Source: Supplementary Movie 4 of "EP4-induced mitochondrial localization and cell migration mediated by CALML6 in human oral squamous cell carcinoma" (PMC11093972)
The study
The authors work with human oral squamous cell carcinoma cells (HSC-3 line) and test how EP4, a prostaglandin E2 receptor, and calcium-related proteins bear on cell migration.

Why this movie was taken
It is a scratch wound assay testing CALML6, a calmodulin-like protein. Confluent monolayers were scratched with a 1000 µl pipette tip and washed, leaving a cell-free gap. Four panels side by side, left to right: control shRNA (sh CTRL); control shRNA plus ONO-AE1-437, an EP4 agonist (used at 1 µM); CALML6 shRNA (sh CALML6); CALML6 shRNA plus ONO-AE1-437. Bright-field time-lapse, no fluorescent marker; greyscale brightness differs between panels. The paper's scratch assay compares images at 0 and 10 h, but the movie's own duration and frame interval are not stated, and no clock or scale bar is visible.

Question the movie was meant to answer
How does the cell-free gap change over time in each panel, and does this differ with CALML6 knockdown, with the EP4 agonist, or with both?

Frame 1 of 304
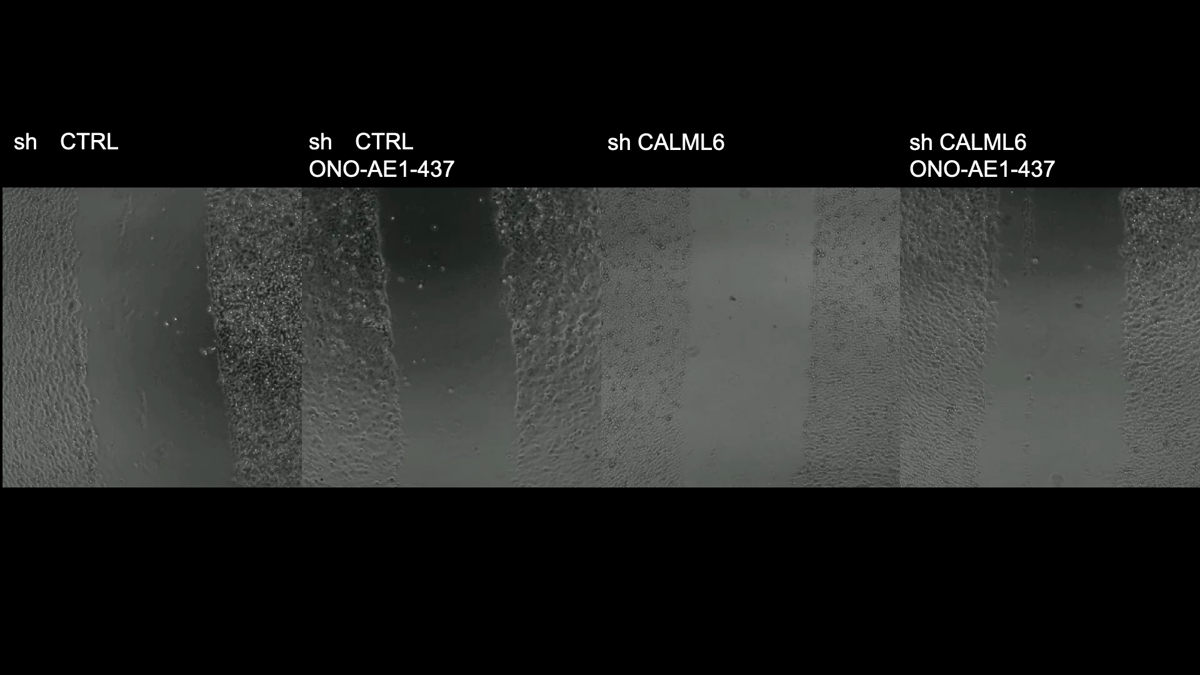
Four monolayers of HSC-3 oral carcinoma cells have just lost a strip of neighbours, and the cells along each cut now border open substrate. In other epithelial and carcinoma sheets, a free edge like this makes border cells polarise, extend actin-driven lamellipodia, build new adhesions and pull followers along through cell-cell contacts; division can also help fill the space over longer times. EP4 is a prostaglandin E2 receptor known to signal through Gs and cAMP, and in some cells it also engages calcium pathways. Calcium in turn tunes actomyosin contraction and adhesion turnover. CALML6 resembles calmodulin, so it may relay such a calcium signal. Activating EP4 with ONO-AE1-437, with and without CALML6 knockdown, asks whether the agonist alters migration and whether that effect needs CALML6.

The sheets still appear to be at or near their starting state: all four gaps are open, with fairly straight borders and no cell bridges. In the close-up of the agonist-treated control, the border is slightly ragged with no clear broad protrusions, and only a few small round bodies, probably detached cells or debris, lie in the gap. That gap starts slightly narrower than the others, so closure should be judged against each panel's own starting width.

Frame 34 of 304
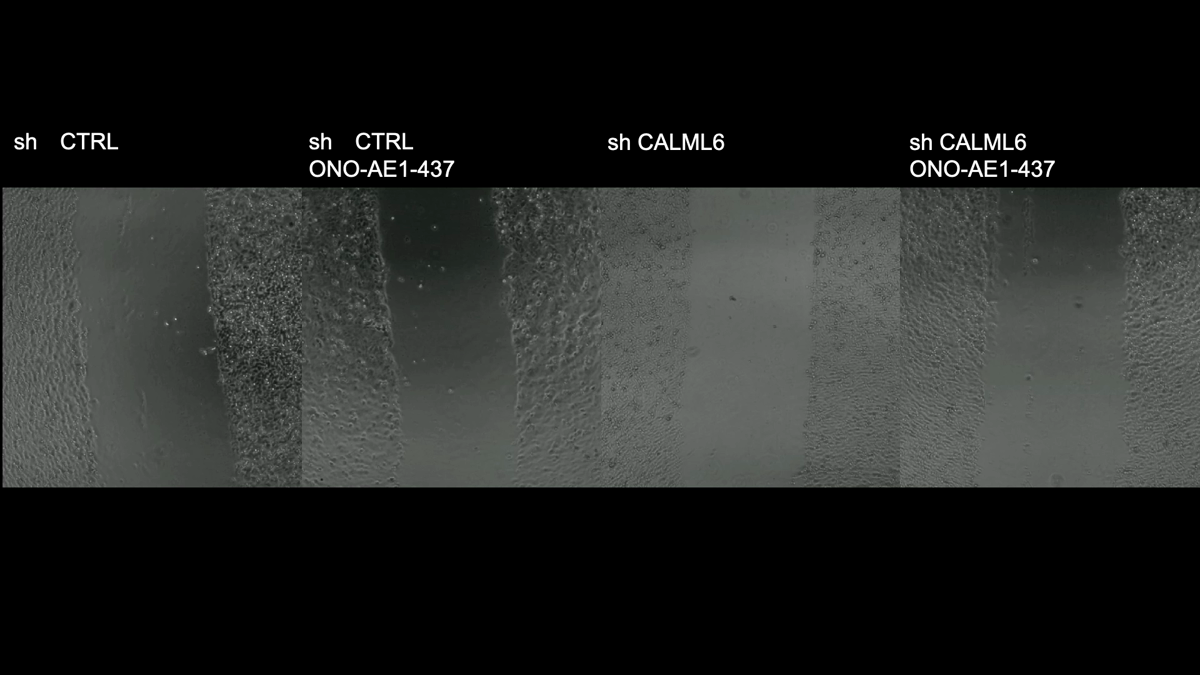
None of the four monolayers has visibly begun to close its wound: the borders keep their starting positions in control and CALML6-knockdown cells, with or without the EP4 agonist. In the untreated control, even individual border cells keep the same outlines, with no new lamellipodia, no rounding for division and no reshuffling among the cells behind them. The small bodies in the gap also stay where they were.

In other scratched sheets, edge cells often need minutes to hours to reseal, polarise and build adhesions before the front advances, so a lag is plausible here. But such complete stillness, down to single cells, could equally mean that little real time has passed or that the movie is holding its first image; without a clock these cannot be separated. The lack of movement therefore says nothing yet about EP4 or CALML6.

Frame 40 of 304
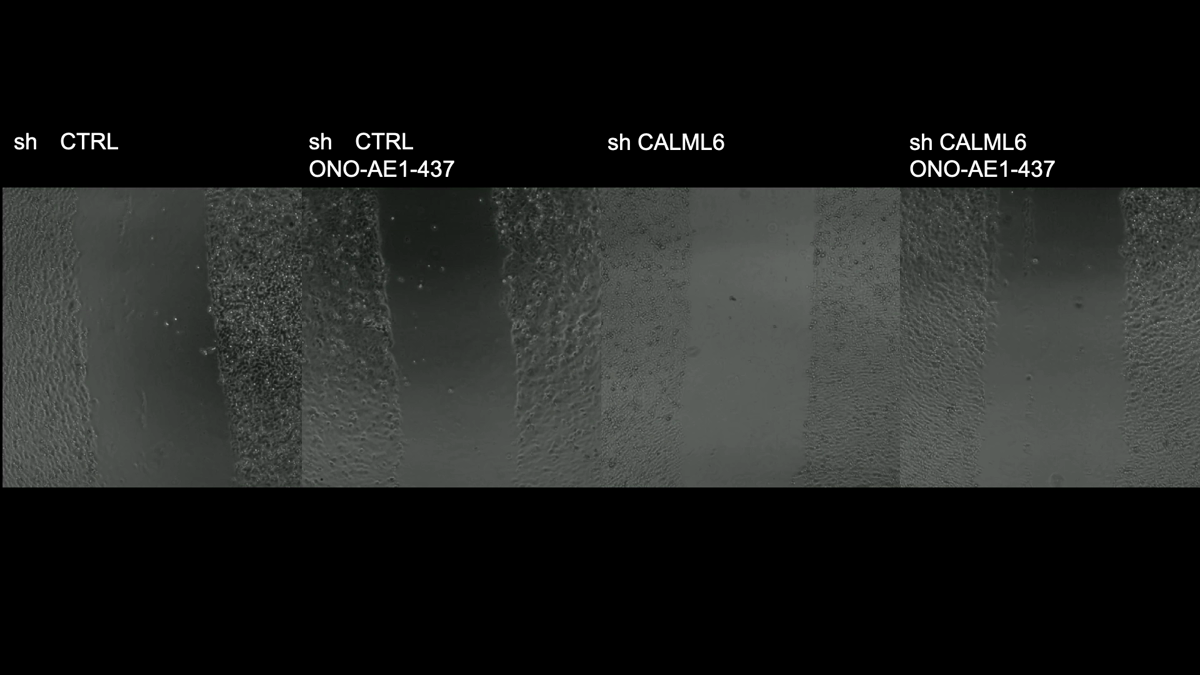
The CALML6-knockdown cells still have not moved into their wound. Both borders hold their line in the close-up, the rounded cells along the cut keep the same positions and outlines, and the particles in the gap have not shifted. No border cell has visibly extended a lamellipodium, and no follower cell has changed place. The other three monolayers likewise keep their gap widths, with or without the EP4 agonist. The slight dimming of the field is a brightness change, not thinning or spreading of the cells.

Because neither cells nor loose particles move, this interval probably covers very little real time, or the movie is still showing its starting image. A lag before migration remains possible, but this stillness is not evidence that losing CALML6 slows the cells, since the control sheets are just as still.

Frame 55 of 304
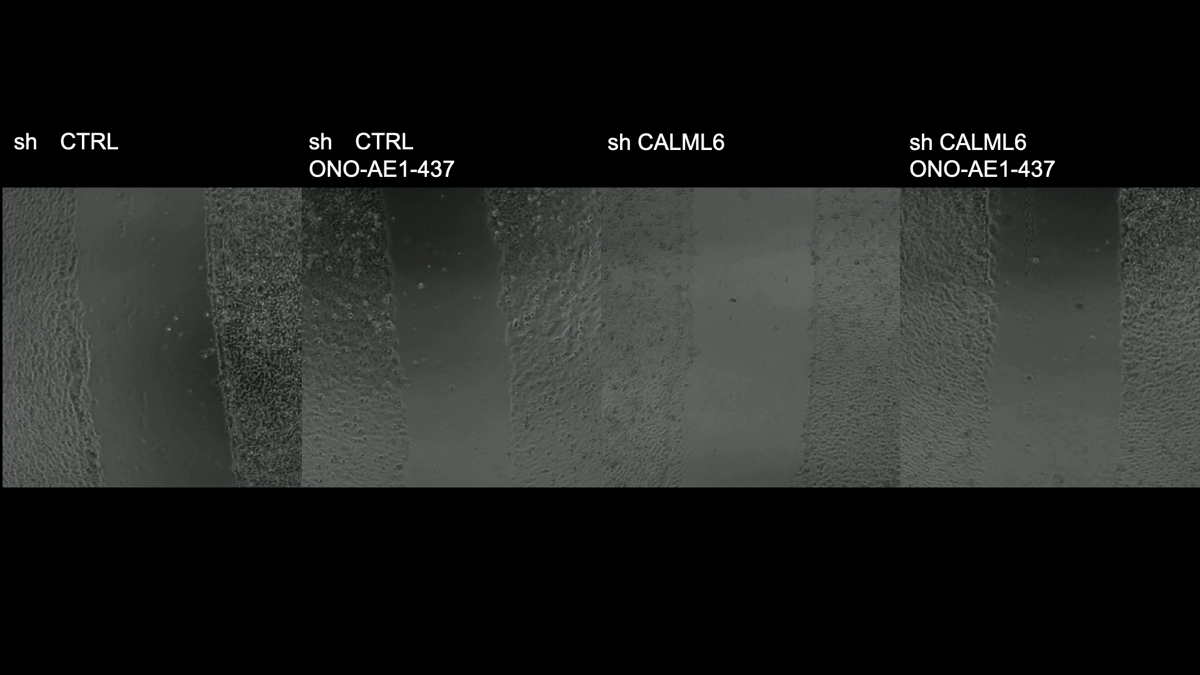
The border cells have begun migrating into the wound. The advance is clearest in agonist-treated control cells, whose gap narrows by about a twentieth, more from the right-hand front than the left. Debris in the gap shifts only slightly, far less than that front advances, so this is cell movement rather than stage drift. The front stays continuous, without cells breaking away, and cells behind it have shifted too, which fits collective spreading: edge cells probably push out lamellipodia while followers stay attached, although individual lamellipodia are not resolved.

Both CALML6-knockdown sheets gain about 3% of their gaps, with or without agonist, and untreated control cells move least. Borders become more sharply outlined, most clearly in the untreated control, perhaps as edge cells flatten or thicken. This hints that EP4 activation speeds early migration, but the differences are small and the borders uneven, so CALML6 dependence remains open.

Such an abrupt start after complete stillness favours the earlier suggestion of a held starting image over a biological lag.

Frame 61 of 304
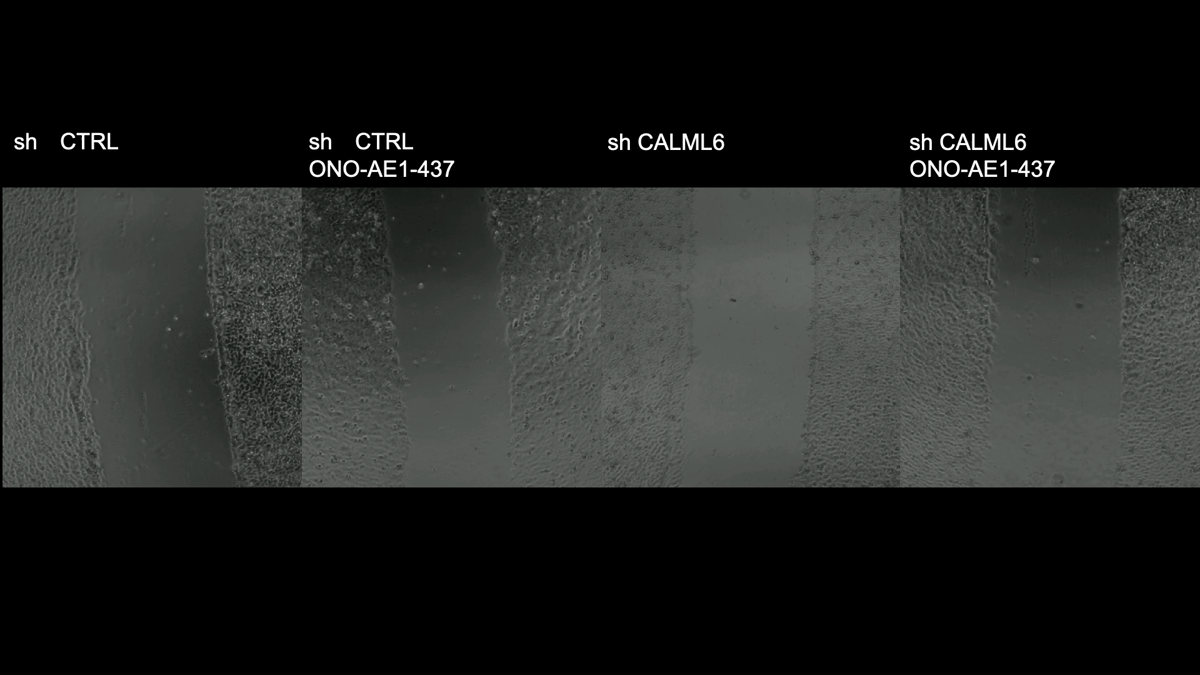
The four monolayers did not visibly advance over this interval. In untreated control cells, the folded, thick-looking border keeps its contour, a small rounded body stays attached at the same point on the edge, and the cells behind it keep their arrangement. Loose particles in the gap have not moved either. The agonist-treated control and both CALML6-knockdown sheets also hold their fronts, so the small differences seen at the last step neither grow nor shrink.

It is unlikely that all four sheets paused together just after starting to migrate. In other epithelial sheets, edge cells keep ruffling and changing shape even when their net progress is slow. The movie is probably holding a single time point again, so my earlier idea of a held starting image may extend to later images. If so, the cells' apparent burst before this was accumulated migration shown as one jump, and frame number cannot give their speed.

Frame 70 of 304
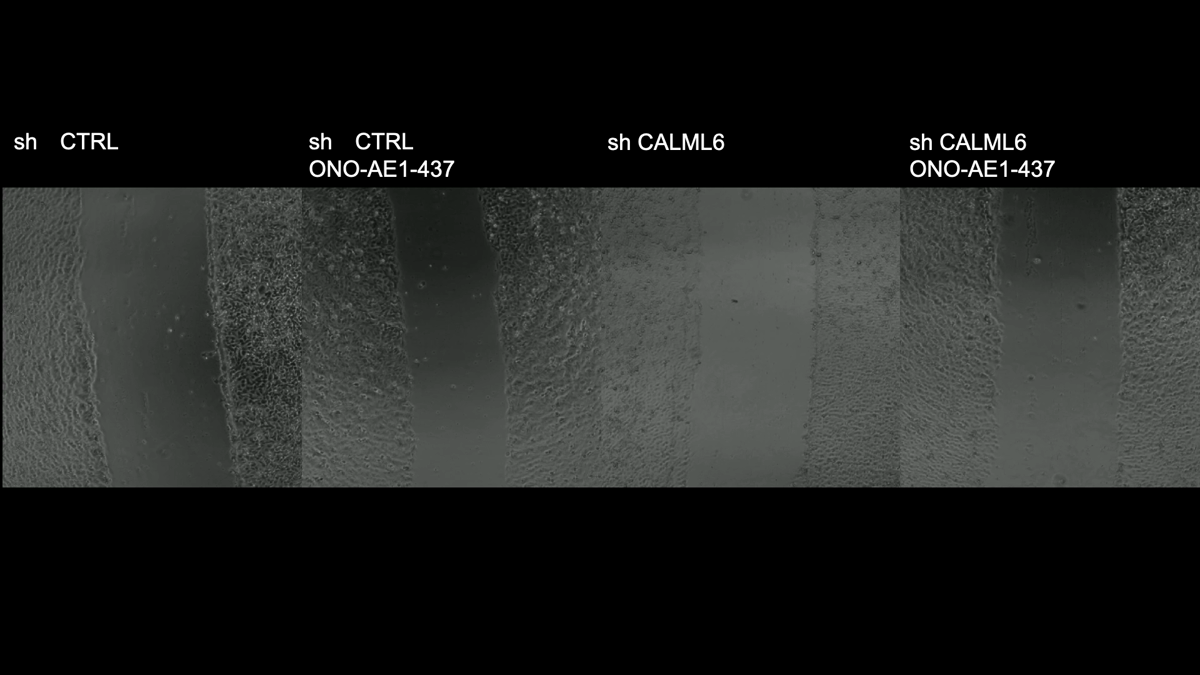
The carcinoma sheets have resumed moving into their wounds, and the EP4-stimulated control cells again lead. Both of their fronts advance as continuous sheets, narrowing the gap by roughly a tenth, well beyond the slight common shift of the debris between them. The step in the right-hand border has smoothed out, which fits cells still joined to their neighbours and pulling or spreading together, probably with actin-driven protrusion at the edge.

Untreated control cells and both CALML6-knockdown sheets each gain about half as much, roughly 5%. Without agonist this comes mainly from the left border; knockdown cells with agonist move in from both. Knockdown cells can therefore still migrate, about as much with agonist as without at this step. This strengthens the hint of an EP4 effect and begins to suggest that it needs CALML6, perhaps through calcium-dependent control of adhesion or contraction. However, this is one field per condition with small, uneven movements.

The monolayers were unchanged at first and then all shifted, supporting the idea that the movie steps between held time points.

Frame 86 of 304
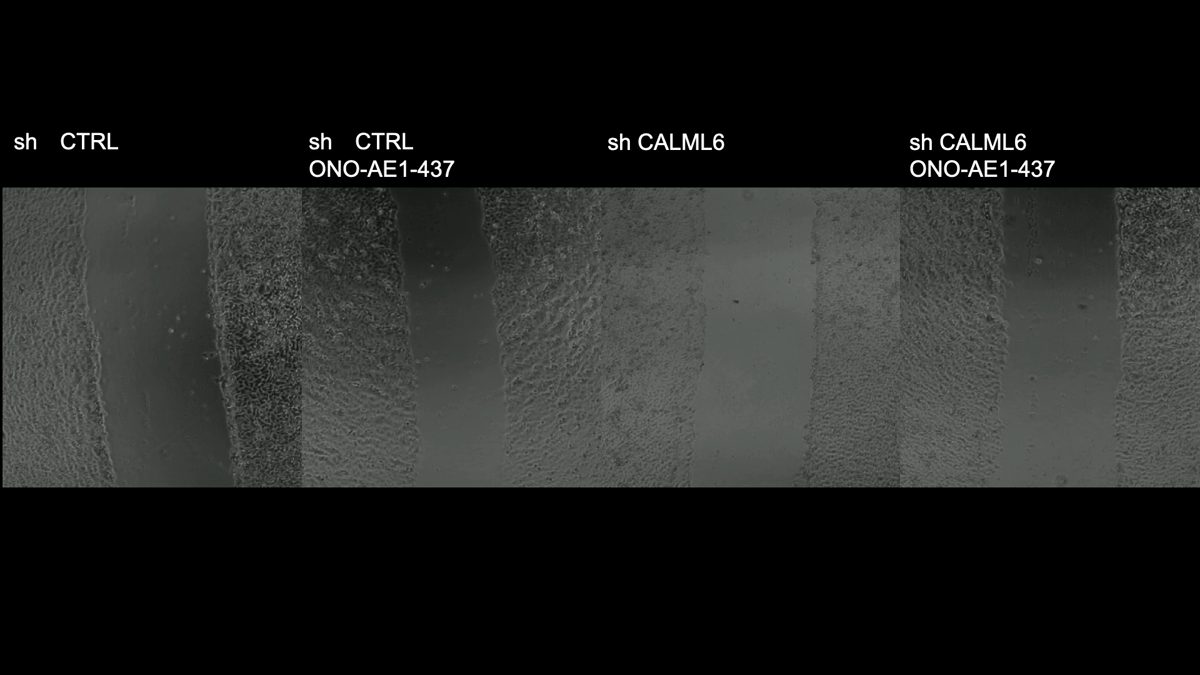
The EP4-stimulated control cells keep spreading into the wound as a joined sheet. Both fronts advance, narrowing the gap by slightly under a tenth, while debris shifts only slightly. Behind the right-hand front, cells now form oblique rows leading toward the gap and fewer stand out as bright, rounded bodies. This fits followers flattening and aligning as edge cells pull on them through junctions, though a focus change could also reduce that brightness and the forces are not visible.

The two sheets without agonist each gain about 3%, almost all from the left. Knockdown cells with agonist do better: once the common shift of the debris is allowed for, both their borders advance and the gap narrows by about 6%, close to the stimulated control at this step. This weakens my earlier reading that agonist makes no difference without CALML6. Some EP4 response may persist, through remaining CALML6 or a parallel route such as cAMP, but the difference is small. The sheets first stayed unchanged, so the held-image pattern continues.

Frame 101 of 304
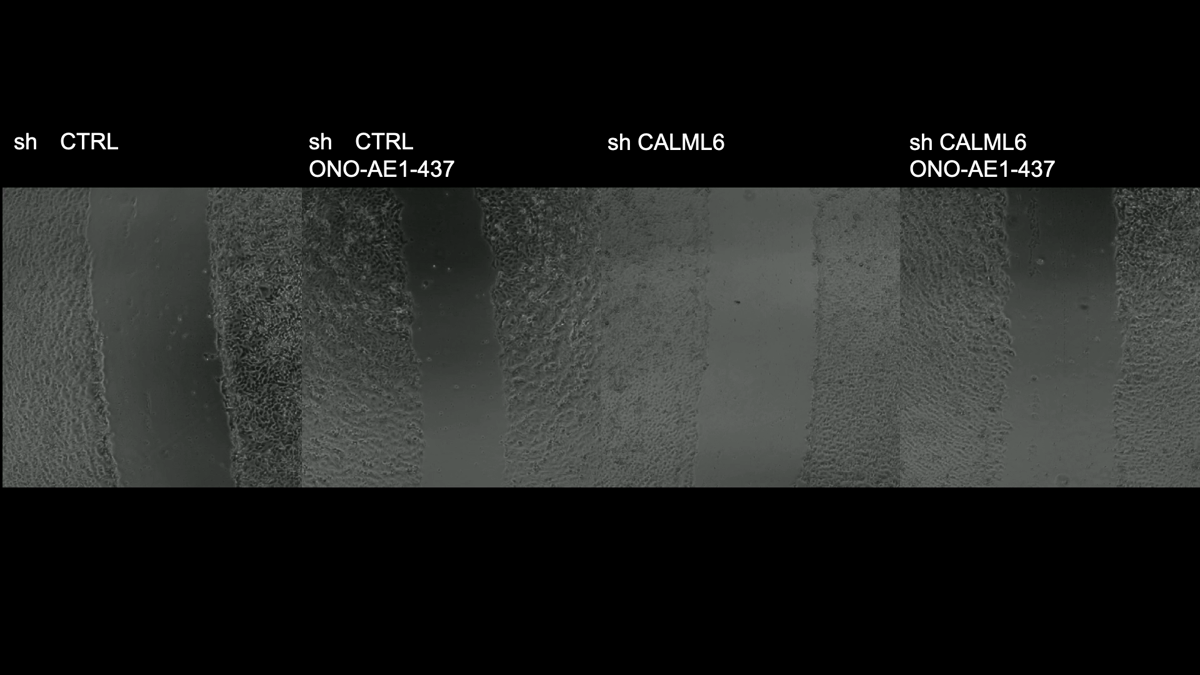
The EP4-stimulated control cells keep closing their wound, but their right-hand front now advances unevenly. One rounded group of border cells bulges into the gap, while cells just above it lag and leave a notch. The advance is modest, somewhat under a tenth of the gap, after allowing for a small shift in the debris. Cells remain joined along the front, so this probably reflects local differences in protrusion, adhesion or contraction rather than single cells escaping; discrete leader cells cannot be identified.

The oblique rows behind this front have partly broken up into a more irregular texture. This weakens my earlier suggestion of stable follower alignment, although focus may contribute.

Untreated control cells gain only a little, again mainly from the left, and knockdown cells without agonist move about as slightly. Knockdown cells with agonist gain about twice that, advancing from both borders once the common debris shift is removed, nearly keeping pace with the stimulated control. An EP4 response that survives partial CALML6 loss therefore remains possible. The cells change in a single late jump, so their speed is still unknown.

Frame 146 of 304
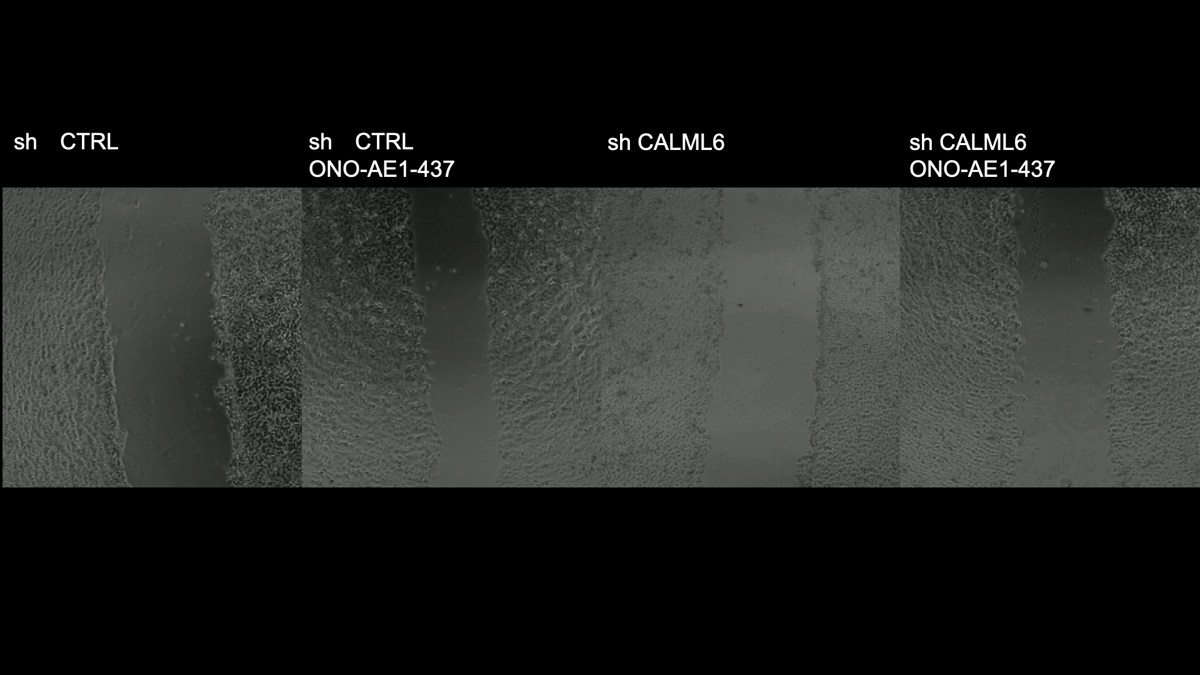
The EP4-stimulated control cells remain fastest, advancing from both sides and narrowing their gap by about a quarter. Cells that lagged at the notch have largely caught up, leaving a smoother right-hand front, which fits joined neighbours evening out local differences. Just behind it, followers briefly form a small whorl that then becomes indistinct, so the sheet is rearranging internally as it spreads.

CALML6-knockdown cells with agonist advance from both borders and narrow their gap by just under a fifth. Knockdown cells without agonist gain about 15%, mostly from the left, more than the roughly 10% of untreated controls, whose right-hand front becomes scalloped but gains little. Agonist therefore adds a great deal to control cells over this interval but little to knockdown cells. This supports an EP4 response that depends partly on CALML6; the small remainder could reflect residual CALML6 or a parallel cAMP route, but knockdown efficiency is not visible and only one field is shown.

Progress accumulates over three successive held images, with no sign of slowing in the agonist-treated control.

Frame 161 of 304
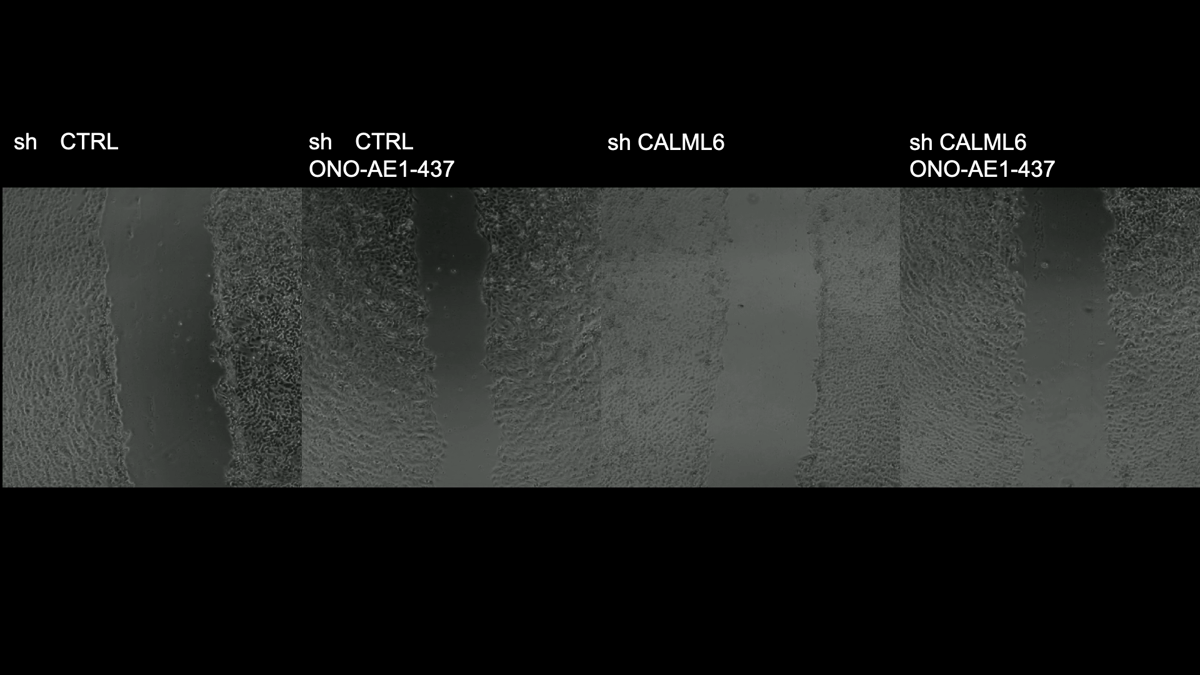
The EP4-stimulated control cells continue to close their wound from both sides, narrowing the gap by a little over a tenth while debris between the fronts stays almost in place. Their right-hand front becomes scalloped again: border groups bulge forward on either side of a small notch, where cells barely advance. The evening-out I noted earlier was therefore temporary. The cells stay joined, so neighbouring groups probably alternate between protruding and being held back by junctions or contraction, although no discrete leader cells are resolved. Behind this front, the coarse ridges give way to a finer network of narrow cell outlines, which fits continuing rearrangement, though focus may contribute.

The other three sheets gain less. Knockdown cells with agonist narrow their gap by about 6–7%, from both borders, slightly ahead of the 4–5% of the two sheets without agonist, which advance mainly from the left. The agonist thus still helps knockdown cells a little, much less than it helps controls, so partial dependence on CALML6 remains plausible. The cells are unchanged until one late jump, so this is a single time step.

